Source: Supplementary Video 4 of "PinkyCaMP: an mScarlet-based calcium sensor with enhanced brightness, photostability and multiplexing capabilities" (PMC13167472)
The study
The authors build PinkyCaMP from the red fluorescent protein mScarlet and test it in purified protein, cultured cells, brain slices and living mice, including together with green sensors and blue-light optogenetics.

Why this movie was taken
It tests recording two calcium sensors at once in different neurons. Gad2-Cre mice received two viruses in dorsal hippocampal CA1: Cre-dependent GCaMP8s (green sensor), intended for GAD2-positive inhibitory neurons, and PinkyCaMP under the CaMKII promoter, intended for pyramidal neurons. Both brighten when calcium rises. Mice were awake and head-fixed, imaged by two-photon microscopy through a hippocampal window, with both sensors excited at 980 nm. Single overlay panel; in the matching figure the red channel (PinkyCaMP) is magenta and the green channel (GCaMP8s) cyan, presumably the same here. The printed clock runs from 0 to about 315 s. Acquisition was 30 frames per second over a field of about 340 × 340 µm; the movie has fewer distinct frames and may be cropped. No scale bar is visible.

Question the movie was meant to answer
What calcium activity does each channel show over time, and how far do the two channels' signals separate or overlap?

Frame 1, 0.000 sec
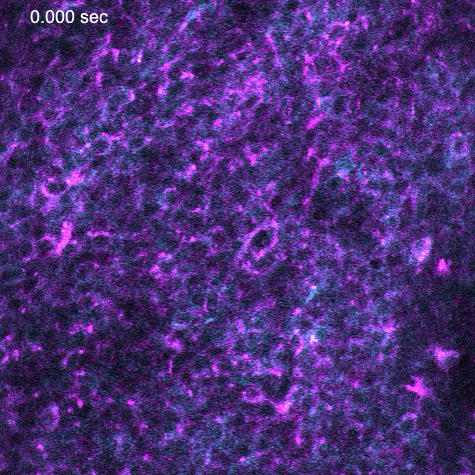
In dorsal CA1 of this awake mouse, pyramidal neurons carry the hippocampal output, while GAD2-positive interneurons release GABA onto their cell bodies, dendrites and each other, controlling when they fire. Spikes open voltage-gated calcium channels, and the calcium that enters brightens whichever sensor the cell holds: PinkyCaMP, intended for pyramidal cells, or GCaMP8s, intended for interneurons. Excitation normally recruits inhibition within milliseconds, but sensor signals last far longer than spikes, so the movie can show which cells are active together better than who fired first.

A single frame gives only a baseline, because brightness reflects expression as well as calcium. PinkyCaMP fills a dense felt of neuropil and outlines several somata as rings around dark centres, as expected when a sensor stays in cytoplasm and out of the nucleus. GCaMP8s is fainter, clearest in a few short neurite-like segments and diffuse patches; no soma stands out as strongly lit by it alone. Some structures, including one bright spot and an oval soma near the dim tissue edge, carry both signals, which could mean intermingled processes, co-expression, spectral bleed-through or autofluorescence. Compact, irregular PinkyCaMP-channel bodies near that edge may be non-neuronal cells or aggregates; if they never fluctuate, they are probably not reporting spiking.

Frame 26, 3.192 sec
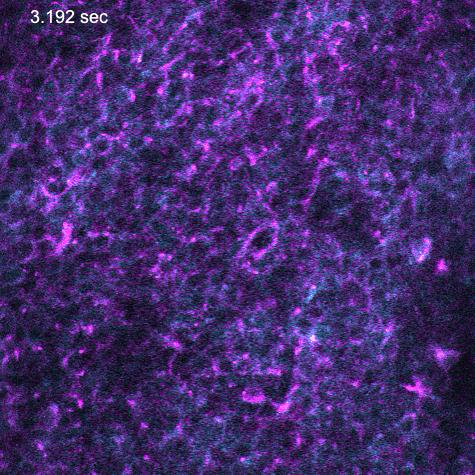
One putative pyramidal cell low in the field is probably firing in brief bouts. Its PinkyCaMP signal, already raised at the start, brightens by 0.5 s, sinks by about 1.6-2.1 s, then peaks at about 2.7 s and is still raised now. The bent process beside it changes little and shows none of these swings, so they are local to this cell. Probably each spike burst admits calcium faster than pumps and exchangers clear it. GCaMP8s stays flat in this soma throughout.

Its neighbours show no comparable burst. The large oval ring keeps its outline, and the compact bodies near the dim edge stay bright, which fits a non-spiking origin but is too short a test.

A GCaMP8s-weighted patch beyond the large ringed soma is bright at the start and much weaker by 0.5 s, with no PinkyCaMP change, so it is probably the tail of a brief burst in a separate neuron. The short GCaMP8s neurite segment and the dual-signal spot persist. PinkyCaMP falls by about 15% across the whole field within these three seconds, GCaMP8s by somewhat less. A ringed soma near the field's edge fades with it, more likely early bleaching or settling of the excitation than falling calcium.

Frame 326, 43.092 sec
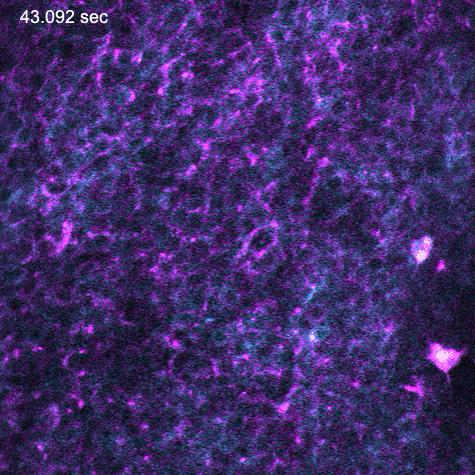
Several neurons fire in strong, separate bouts, the strongest being two beside the dim tissue edge. The oval soma goes from rest to display saturation between 8 and 9 s, filling a long process, falls back after 13 s and fires again from about 40 s. The triangular cell starts bouts near 7.4, 15.5, 26.5 and 39.4 s with dips between. This corrects my suggestion that the compact edge bodies are non-neuronal: this one is an active neuron, though its small and branched neighbours remain steady.

Calcium entry during spike trains probably drives these surges. The oval cell brightens in both channels, in soma and process. The triangular cell's rim and process are almost pure PinkyCaMP, with GCaMP8s-channel signal only in its saturated centre, so it may hold little GCaMP8s or show slight crosstalk. CaMKII-promoter viruses labelled 0-35% of hippocampal interneurons, depending on type and construct (PMC10088982).

Other cells fire briefly in both channels: a small soma beside the dual-signal spot at 4.8 s, a lower-corner soma at 6.4 s, and a small round cell abutting the large ringed soma at 17 s. PinkyCaMP alone rises repeatedly in the low cell, at 24-25 s in a far-edge cell, and mainly PinkyCaMP in a neurite with a diffuse patch from 6 to about 35 s. A GCaMP8s soma flashes without clear PinkyCaMP at 24.5 s.

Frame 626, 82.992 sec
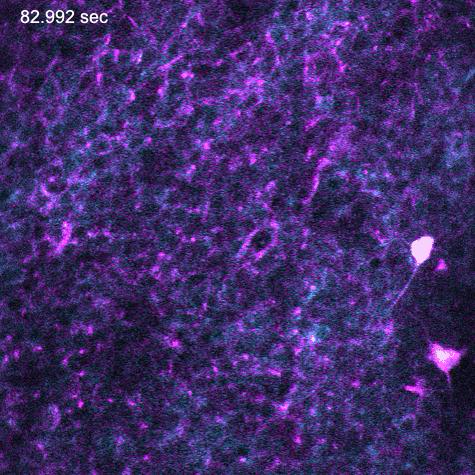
The two neurons beside the dim edge keep firing in bouts, largely independently. Both are strongly lit near 47-50 s. The triangular cell quiets by 54-56 s while the oval soma fires again at about 52 s and fades later, and both are low at 63 s. The triangular cell fires alone from 69.7 s, and the oval one surges only at about 81.5 s, when signal fills its soma and a thin neurite. Their steady neighbours argue against a focus change. Shared input or local inhibition may set these bouts, but the movie cannot separate them.

At rest the oval soma looks more GCaMP8s-weighted than the PinkyCaMP-weighted triangular cell. A fixed bleed-through would not readily give different ratios, so co-expression is likelier in the oval cell.

A neurite above the large ringed soma, with diffuse signal beside it, brightens mainly in PinkyCaMP at 52-56 and 80-83 s, possibly dendritic calcium in a pyramidal cell. The low cell fires at 69, 74.5 and 81 s in PinkyCaMP alone, as a pyramidal cell should. The lower-corner neuron bursts at 48-52, 65 and 76 s in both channels, so it probably carries both sensors. A GCaMP8s-weighted soma around the dual-signal spot flashes at 44, 71 and 77-79 s, and its small neighbour at 72.5 s in both channels.

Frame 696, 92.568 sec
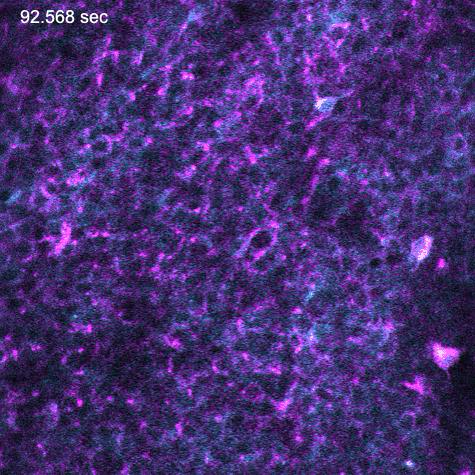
GCaMP8s-weighted neurons fire at different times. The soma around the persistent dual-signal spot lights again at 84.6 s, fades by 86.2 s and is near baseline by 87.8 s, probably a short spike burst followed by calcium extrusion. A second soma, high in the field, strengthens from 89 s and is brightest now, with signal entering a process. Most of that soma changes more in GCaMP8s than in PinkyCaMP, but PinkyCaMP also rises a little there and clearly at one corner, so it may hold some of both sensors or overlap a PinkyCaMP process. Beyond it, a compact structure flashes in both channels at 84.1 and 86.2 s.

The oval neuron stays near saturation until about 86.7 s, apart from a slight dip at 84.6 s, then declines over several seconds; its firing is probably tapering, though sensor decay contributes. Its soma is no longer saturated and shows both signals, supporting co-expression. The triangular cell falls to a low by 88 s and recovers by 90 s.

A PinkyCaMP soma at the far edge of the field starts at 86.7 s and peaks at 88.8 s with almost no GCaMP8s, probably pyramidal activity. Such a bright cell leaving the other channel nearly flat weakens wholesale bleed-through as the explanation for dual-signal cells.

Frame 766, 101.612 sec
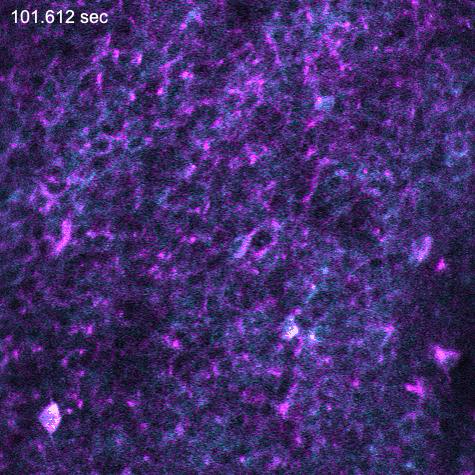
Firing moves among cells on separate schedules. The lower-corner neuron, at rest since its bursts before 80 s, fires by 99 s, eases by 101 s and surges to its strongest now. A small soma beside the persistent dual-signal spot flashes at 94.2, 96.8 and 101.1-101.6 s and is dim in between, so its bursts probably end within a second or two and calcium clears before the next; the steady spot argues against focal drift. Both cells brighten in both channels before saturating, suggesting co-expression.

The low putative pyramidal cell lights at 95.8 s and again at 99 s, with GCaMP8s flat throughout, which supports a pyramidal identity. A GCaMP8s neurite and a spot beyond it brighten at 96.8 s, possibly interneuron dendritic or axonal calcium.

The oval neuron keeps declining, the triangular one falls after 97 s following a last peak at 94.7 s, and the high GCaMP8s-weighted soma fades. These staggered declines suggest separate drive rather than a shared inhibitory switch-off.

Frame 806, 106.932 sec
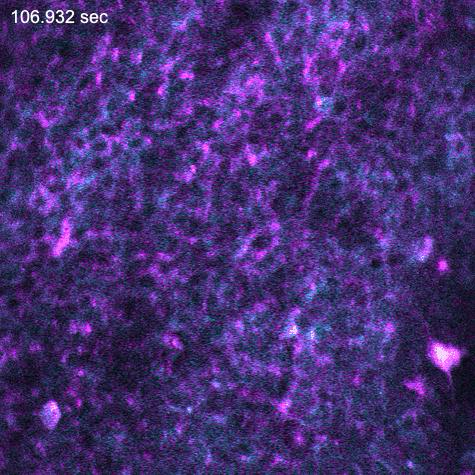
The triangular neuron beside the dim edge starts a new, strong bout. It is at its weakest around 105.3 s, jumps by 106.4 s and is near saturation now, with signal in a process below the soma and probably a finer one above. Calcium is probably accumulating during a spike train, and the filled neurites fit spikes invading them. The rise begins while the large ringed soma is still sharp. That soma softens in the last frame, so a small focal shift may affect the final brightness.

The small soma beside the persistent dual-signal spot dims by 102.7 s, then flashes in both channels at 104.3 s, its strongest yet, with signal reaching a short process. It declines slowly over the remaining 2.5 s and is still raised now, slower than the one-to-two-second clearance I suggested earlier, probably because of a larger calcium load or continued spiking. The lower-corner neuron dips by 103.7 s, fires a second burst in both channels that peaks at about 104.8 s, and is already falling by 105.9 s, before the image softens, so its decline is probably calcium clearance.

A GCaMP8s-weighted neurite at the field's far edge brightens briefly at 102.7 s without a clear PinkyCaMP match, possibly interneuron activity.

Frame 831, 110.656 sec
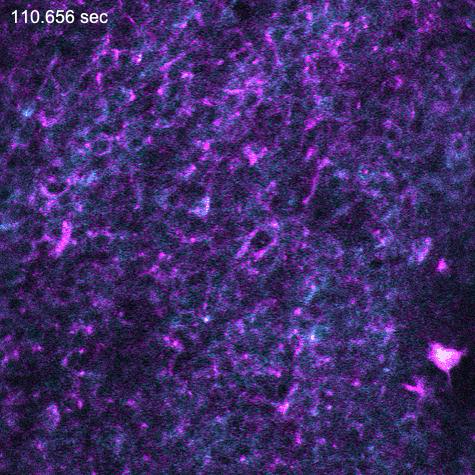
A neuron up and to one side of the large ringed soma begins firing. It is indistinct at 106.9 s, lit by 107.5 s, bright at 108.0 s, weaker by 109.6 s and partly recovered now. Both channels rise, with GCaMP8s prominent, so this is probably another co-expressing interneuron. The fast rise and slower, incomplete fall fit a short spike burst, calcium extrusion and then some renewed firing.

The triangular neuron stays near saturation even after the ringed soma sharpens again, so its bout is real and not the product of the focal shift I flagged; saturation hides any change in its rate. The lower-corner neuron keeps fading to a faint outline despite that refocus, pointing to falling calcium. The small soma beside the persistent dual-signal spot has also gone quiet.

A GCaMP8s-weighted patch near the field's edge appears at 108.5 s and persists, possibly an interneuron process. A compact dual-signal spot appears at 109.6 s, but improving sharpness could have revealed it.

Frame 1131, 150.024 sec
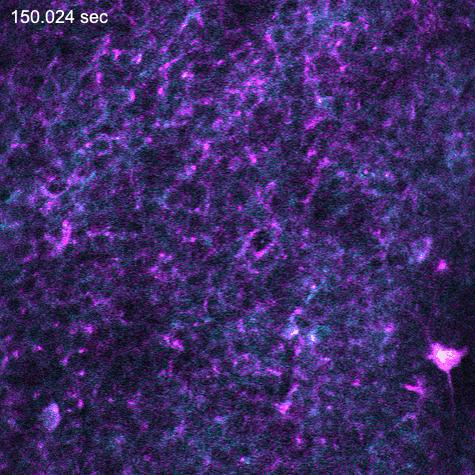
The two neurons beside the dim edge fire on different rhythms. The triangular cell bursts repeatedly, starting new bouts near 114.7, 124, 132.5, 137.8 and 149.5 s, with calcium partly cleared between them and processes above and below its soma refilled by 150 s. The oval soma fires only from 127 to about 138 s, with a dip at 131 s. The triangular cell is low during that dip but bursts again at 132.5 s while the oval cell is saturated, so they overlap rather than take turns, and separate drive is the simpler reading.

Other dual-signal cells resume: the small soma beside the persistent dual-signal spot fires from 135 s in repeated short bursts to 150 s, and the lower-corner neuron, quiet until 141 s, bursts at 141.5 and again at 147 s. The soma around the dual-signal spot flashes at 137.8 s.

Elsewhere the sensors separate well. PinkyCaMP alone brightens in a small ringed soma high in the field at 119-125 s and in a far-edge soma at 128-135 s, and another forms a clear ring near that edge at 130-137 s, probably pyramidal firing. The adjacent GCaMP8s-weighted patch, active to about 121 s with lulls, flashes again at 141.5 and 143 s, suggesting a separate interneuron process. A GCaMP8s patch beyond the large ringed soma flashes at 134 s with PinkyCaMP unchanged.

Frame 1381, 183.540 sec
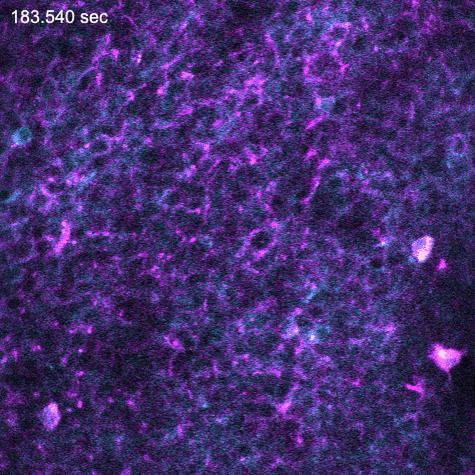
The dual-signal neurons keep bursting on their own schedules. The triangular cell falls to a low at 159-164 s, fires again from 164.9 and 168 s, drops by 174 s and fires at 176 and 181 s. The oval soma gives a brief burst at 158 s, cleared within about three seconds, and then surges from 175.6 s, saturating and filling a long, thin neurite. Because the triangular cell starts a burst within half a second of that surge, strict mutual inhibition looks unlikely. By 183.5 s the neurite has faded while the soma is still raised, probably because a thin process has more membrane per volume and clears calcium faster.

The small soma beside the persistent dual-signal spot bursts every few seconds, near 151, 155, 165, 172 and 176 s, and is near rest now. The lower-corner neuron fires at 164, 168, 178 and 182 s.

The sensors separate clearly in other cells. A GCaMP8s-weighted soma high in the field lights at 161-164 s, and another is new at the far edge now with PinkyCaMP flat, probably interneurons. A PinkyCaMP soma near that edge is lit from 173 to 181 s with little GCaMP8s, possibly a pyramidal cell firing.

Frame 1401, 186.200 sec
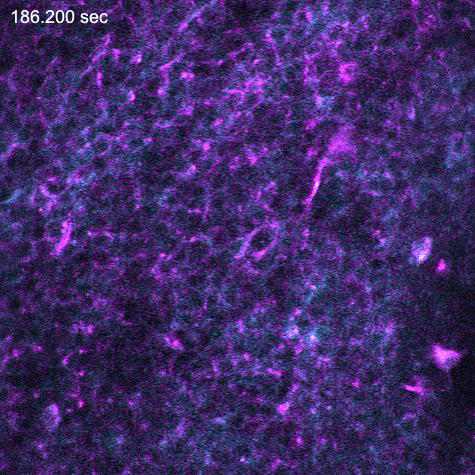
Two putative pyramidal cells are active together. PinkyCaMP in the neurite above the large ringed soma, which had eased by 184.1 s, rebounds by 184.6 s along with the diffuse patch at its end, and a small, ringed soma farther from it lights within the same half second or so. All remain lit, and the patch is strongest now, suggesting continued spiking. Their joint rise supports the dendritic calcium I proposed earlier, and the patch is probably the parent soma just out of focus. Shared excitation could recruit both cells, but one coincidence cannot show it.

GCaMP8s stays flat in the patch and the ringed soma, so the sensors separate well there and wholesale bleed-through looks unlikely. A smaller GCaMP8s-channel rise accompanies only the brightest stretch of the neurite, possibly a crossing process or slight crosstalk. The GCaMP8s-weighted soma between the two cells shows no comparable rise.

Elsewhere firing tapers. The far-edge GCaMP8s soma loses most of its signal by 184.1 s, consistent with a brief transient and this sensor's fast decay. The co-expressing oval and lower-corner neurons fade over two to three seconds, probably as calcium is cleared.

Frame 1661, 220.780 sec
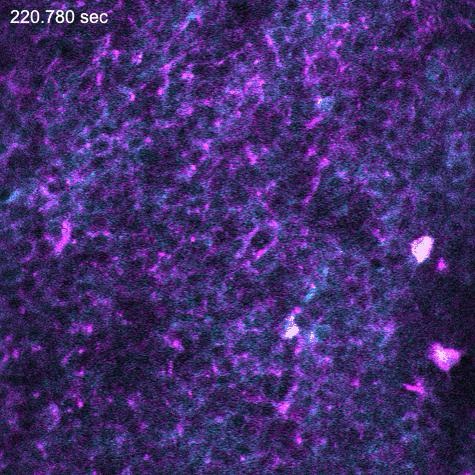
The dual-signal neurons are still bursting on separate schedules. The oval soma stays low through 205 s, fires from 206 s, saturates by 209 s and fills a long neurite. By 215 s the neurite has gone dark while the soma is still raised, repeating the faster clearance expected of thin processes, and the soma surges again from about 217 s. The triangular cell starts bouts at 196, 204 and 215 s and stays lit beside the active oval cell, further weakening mutual inhibition. The lower-corner neuron fires strongly at 193-209 s, and a neuron in the opposite lower corner fires once, in both channels, at 201-204 s.

Two adjacent somata also fire at different times: the small one repeatedly at 193-202 s, at 214 s and now, the one around the persistent dual-signal spot at 195 and 215 s. The latter is GCaMP8s-weighted in its upper part, but PinkyCaMP also rises at its peaks, so some co-expression or overlap is possible.

PinkyCaMP in the pyramidal-like neurite and patch is low by about 196 s and returns at 209-217 s. The ringed soma that fired with them at 185 s fires alone at 201 s and is silent during that later bout, which argues against fixed coupling.

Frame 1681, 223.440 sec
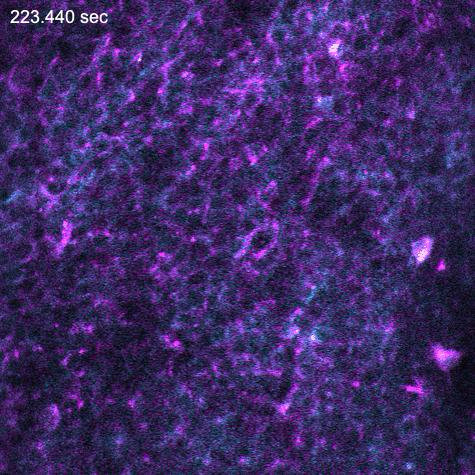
Activity passes from cells that are winding down to small structures that are starting up. The small soma beside the persistent dual-signal spot loses about three quarters of its added signal between 220.8 and 222.9 s, while the GCaMP8s-weighted structures next to it stay visible. Its burst has probably ended, leaving pumps and exchangers to clear the calcium. The oval neuron declines over the same time and remains slightly raised as saturation recedes, showing both sensors again and supporting co-expression.

High in the field, a compact structure flickers in both channels at 221.3 s, then lights strongly by 222.9 s and stays lit, probably a small co-expressing soma or thick process beginning to fire. Another, toward the far edge, flashes at 221.3 s and is much dimmer half a second later, consistent with a brief calcium transient. A third, at the lower border, is lit at 222-223 s in both channels and already fading. In the last frame PinkyCaMP alone begins to rise in the small ringed soma high in the field.

The high GCaMP8s-weighted soma and the pyramidal-like PinkyCaMP neurite change little, so neither joins these events.

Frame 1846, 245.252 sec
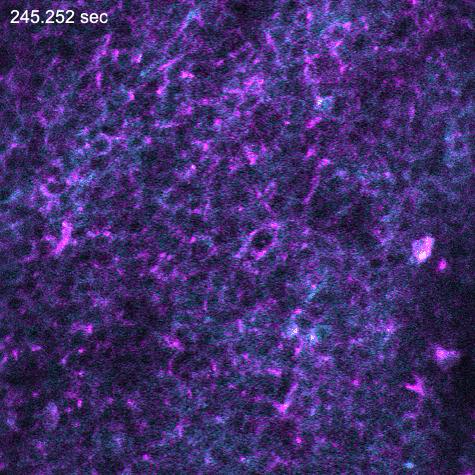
The dual-signal neurons burst one after another, with partial overlap. The small soma beside the persistent dual-signal spot flashes in both channels at 227 s and is quiet by 231 s. The lower-corner neuron peaks at about 229 s, and by 231 s the triangular cell has saturated and filled processes above and below its soma. The oval soma starts a short burst at about 232 s, then saturates from 234 to 240 s with its long neurite lit, while the triangular cell declines. The triangular cell is still bright as the oval one surges, so overlapping, separate drive fits better than strict alternation.

Both large cells lose signal from their processes before their somata, again consistent with faster clearance in thin neurites. The oval neuron is now much dimmer and shows both sensors.

The high compact structure peaks again at 225.6 s, drops by half a second to a second later and is at rest by about 233 s, so its firing was brief. PinkyCaMP alone lights a far-edge soma at 232-240 s and the low cell at 237 s, probably pyramidal cells. The GCaMP8s-weighted soma high in the field strengthens after 240 s, probably an interneuron becoming active. The branched edge body stays steady, still giving no sign of spiking.

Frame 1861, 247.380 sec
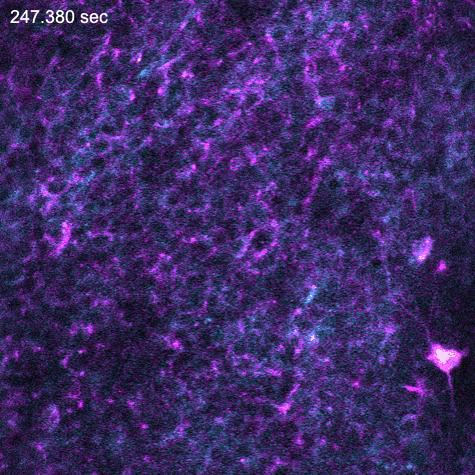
The triangular neuron beside the dim edge launches a new bout while the oval neuron's activity winds down. Its soma is at its lowest near 245.8 s, rises by 246.3 s and reaches near saturation by 247.4 s. A climb lasting about a second suggests calcium accumulating through a spike train, rather than one isolated spike. The process below the soma is already faintly lit at 246.3 s, and a thin one above extends far from the cell by 247.4 s. Diffusion of buffered calcium from the soma would be too slow to fill that length, so spikes probably open channels along the neurites. The steady branched body nearby argues against refocusing.

The oval soma keeps fading with both sensors visible, consistent with calcium clearance after its last bout. The small soma beside the persistent dual-signal spot also dims after 245.8 s, probably ending a brief burst. The nearby GCaMP8s neurite segment looks brighter only in the last frame, too briefly to call firing.

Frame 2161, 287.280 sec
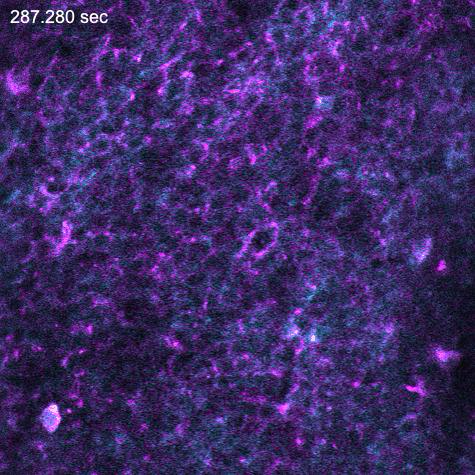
The oval neuron beside the dim edge goes quiet apart from one brief burst while other cells keep firing. Its soma is at rest from about 250 s, jumps in both channels at 267.6 s with its thin neurite faintly lit, is back near rest by 272 s and then stays low. Its strong bouts are thus separated by lulls of tens of seconds. The triangular neuron does not lock into continuous firing meanwhile: it rebounds at 253.8 s, drops by 261 s, saturates again at 264-268 s with its lower process filled, fires at 279 s and is low now. It is already active when the oval cell bursts, and separate drive remains the simpler explanation.

The pyramidal-like neurite and patch brighten together in PinkyCaMP at 251-259 and 273-280 s but not at 267 s, so they follow neither cell consistently. The low cell fires in PinkyCaMP alone at 265.5 and 277-283 s. The soma around the persistent dual-signal spot fires at 253-257 s, GCaMP8s-weighted above and mixed near the spot, whereas its small neighbour bursts in both channels at 276 and 280 s. The lower-corner neuron surges at 262 and 268 s and again from 284 s.

At the far edge, a GCaMP8s-weighted soma lights at 273 s and a PinkyCaMP soma from 286 s, probably an interneuron and a pyramidal cell.

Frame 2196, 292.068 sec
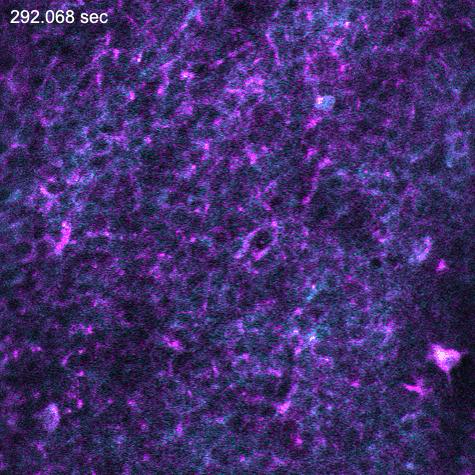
The triangular neuron beside the dim edge ends its lull abruptly. Its soma stays low through 291.0 s, brightens by 291.5 s and is near saturation by 292.1 s, with signal in the process below. A strong spike burst probably loaded it with calcium, since the branched body beside it barely changes. The oval soma stays low with both sensors visible, so the burst does not recruit it.

The lower-corner neuron's surge is ending: it falls steadily and is a faint outline from about 290.5 s, as expected when calcium clearance outpaces entry. The small soma beside the persistent dual-signal spot is quiet by 288.3 s, and the far-edge PinkyCaMP soma also fades.

A GCaMP8s-weighted patch up and to one side of the large ringed soma flashes at 288.3-288.9 s, with a smaller PinkyCaMP rise, and has largely faded by 289.9 s, probably a short burst in the neuron that fired there near 108 s. The high GCaMP8s-weighted soma strengthens from 290 s. PinkyCaMP rises there as well, most at a mixed-signal spot on its side, so some co-expression or overlap is possible.

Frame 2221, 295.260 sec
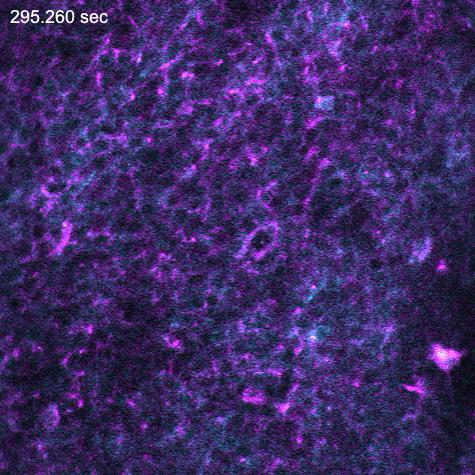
The low putative pyramidal cell starts a new burst. PinkyCaMP shows nothing distinct there through 293.7 s, then lights the soma by 294.2 s and stays raised, so calcium probably entered during a brief spike train that began within that half second. GCaMP8s stays flat, and the bent process beside the cell is steady, which argues against refocusing. This repeats the pure PinkyCaMP bouts seen in this cell from the start and again supports a pyramidal identity.

The triangular neuron fires again at 293.1-293.7 s, extending signal along thin processes above and below its soma, which largely leaves them by 295.3 s while the soma stays bright, again fitting faster clearance in thin neurites. Its PinkyCaMP signal is saturated, but the unsaturated GCaMP8s-channel signal falls by about a third after 293.7 s, so its firing is probably easing.

The high GCaMP8s-weighted soma weakens slightly by the end of the interval, probably as calcium is extruded, and the mixed-signal spot on its side fades too. The oval neuron stays quiet.

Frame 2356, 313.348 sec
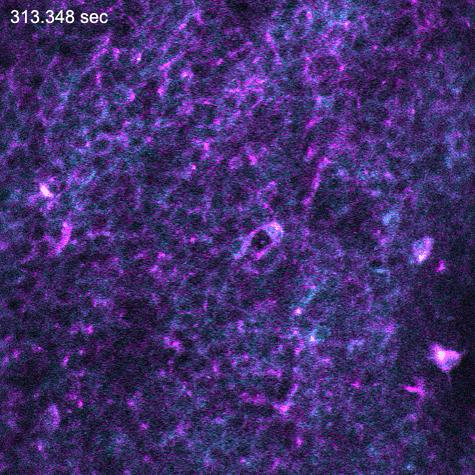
The oval neuron ends a lull of about 35 s with a strong bout: it is low through 304.3 s, near saturation in both channels half a second later, then declines from about 307.5 s and is nearly back to rest by 312.3 s. As saturation recedes, both sensors show again, supporting co-expression, and the slow fall suggests a large calcium load or continued spiking. The triangular cell clears to a low by 301.1 s, fires from 302.2 s, fills its lower process, and is still lit when the oval cell peaks, again arguing against strict alternation; it starts another burst at 313.3 s. The lower-corner neuron fires at 302.7 and 306.4 s, so shared excitation is possible, but its partners differ from bout to bout.

The low pyramidal-like cell loses its PinkyCaMP signal by 299.5 s, ending a bout of about five seconds. A small ringed PinkyCaMP soma high in the field fires at 301.6 s. The pyramidal-like neurite flickers from 302.7 s on, mainly in PinkyCaMP.

A small round cell abutting one end of the large ringed soma flashes in both channels at 312.8 s, as it did near 17 s, while the ring's flanks stay steady, so the ring itself gives no sign of spiking. A compact far-edge structure lights in both channels from 312.3 s, and a GCaMP8s-weighted patch near the oval cell appears at the end.

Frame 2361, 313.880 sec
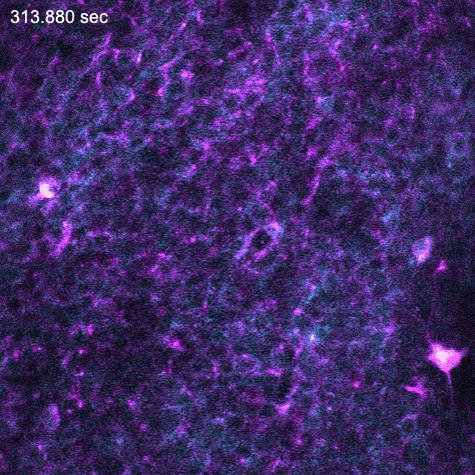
The triangular neuron beside the dim edge is building a new bout. Its soma brightens to near saturation within half a second, and signal extends along the process below it and into a thinner one above. Probably a new spike train is adding calcium, with spikes opening channels along the neurites. The oval cell stays low after its last bout and does not surge with it, which again fits separate drive.

The far-edge compact structure grows brighter and fuller in both channels, so it is probably firing further spikes, perhaps a small co-expressing soma or thick process.

The small round cell at the end of the large ringed soma dims in both channels, probably as calcium is cleared after a brief burst, and the GCaMP8s-weighted patch near the oval cell fades. A small ringed soma high in the field also loses its outline, so a slight focal shift may contribute.

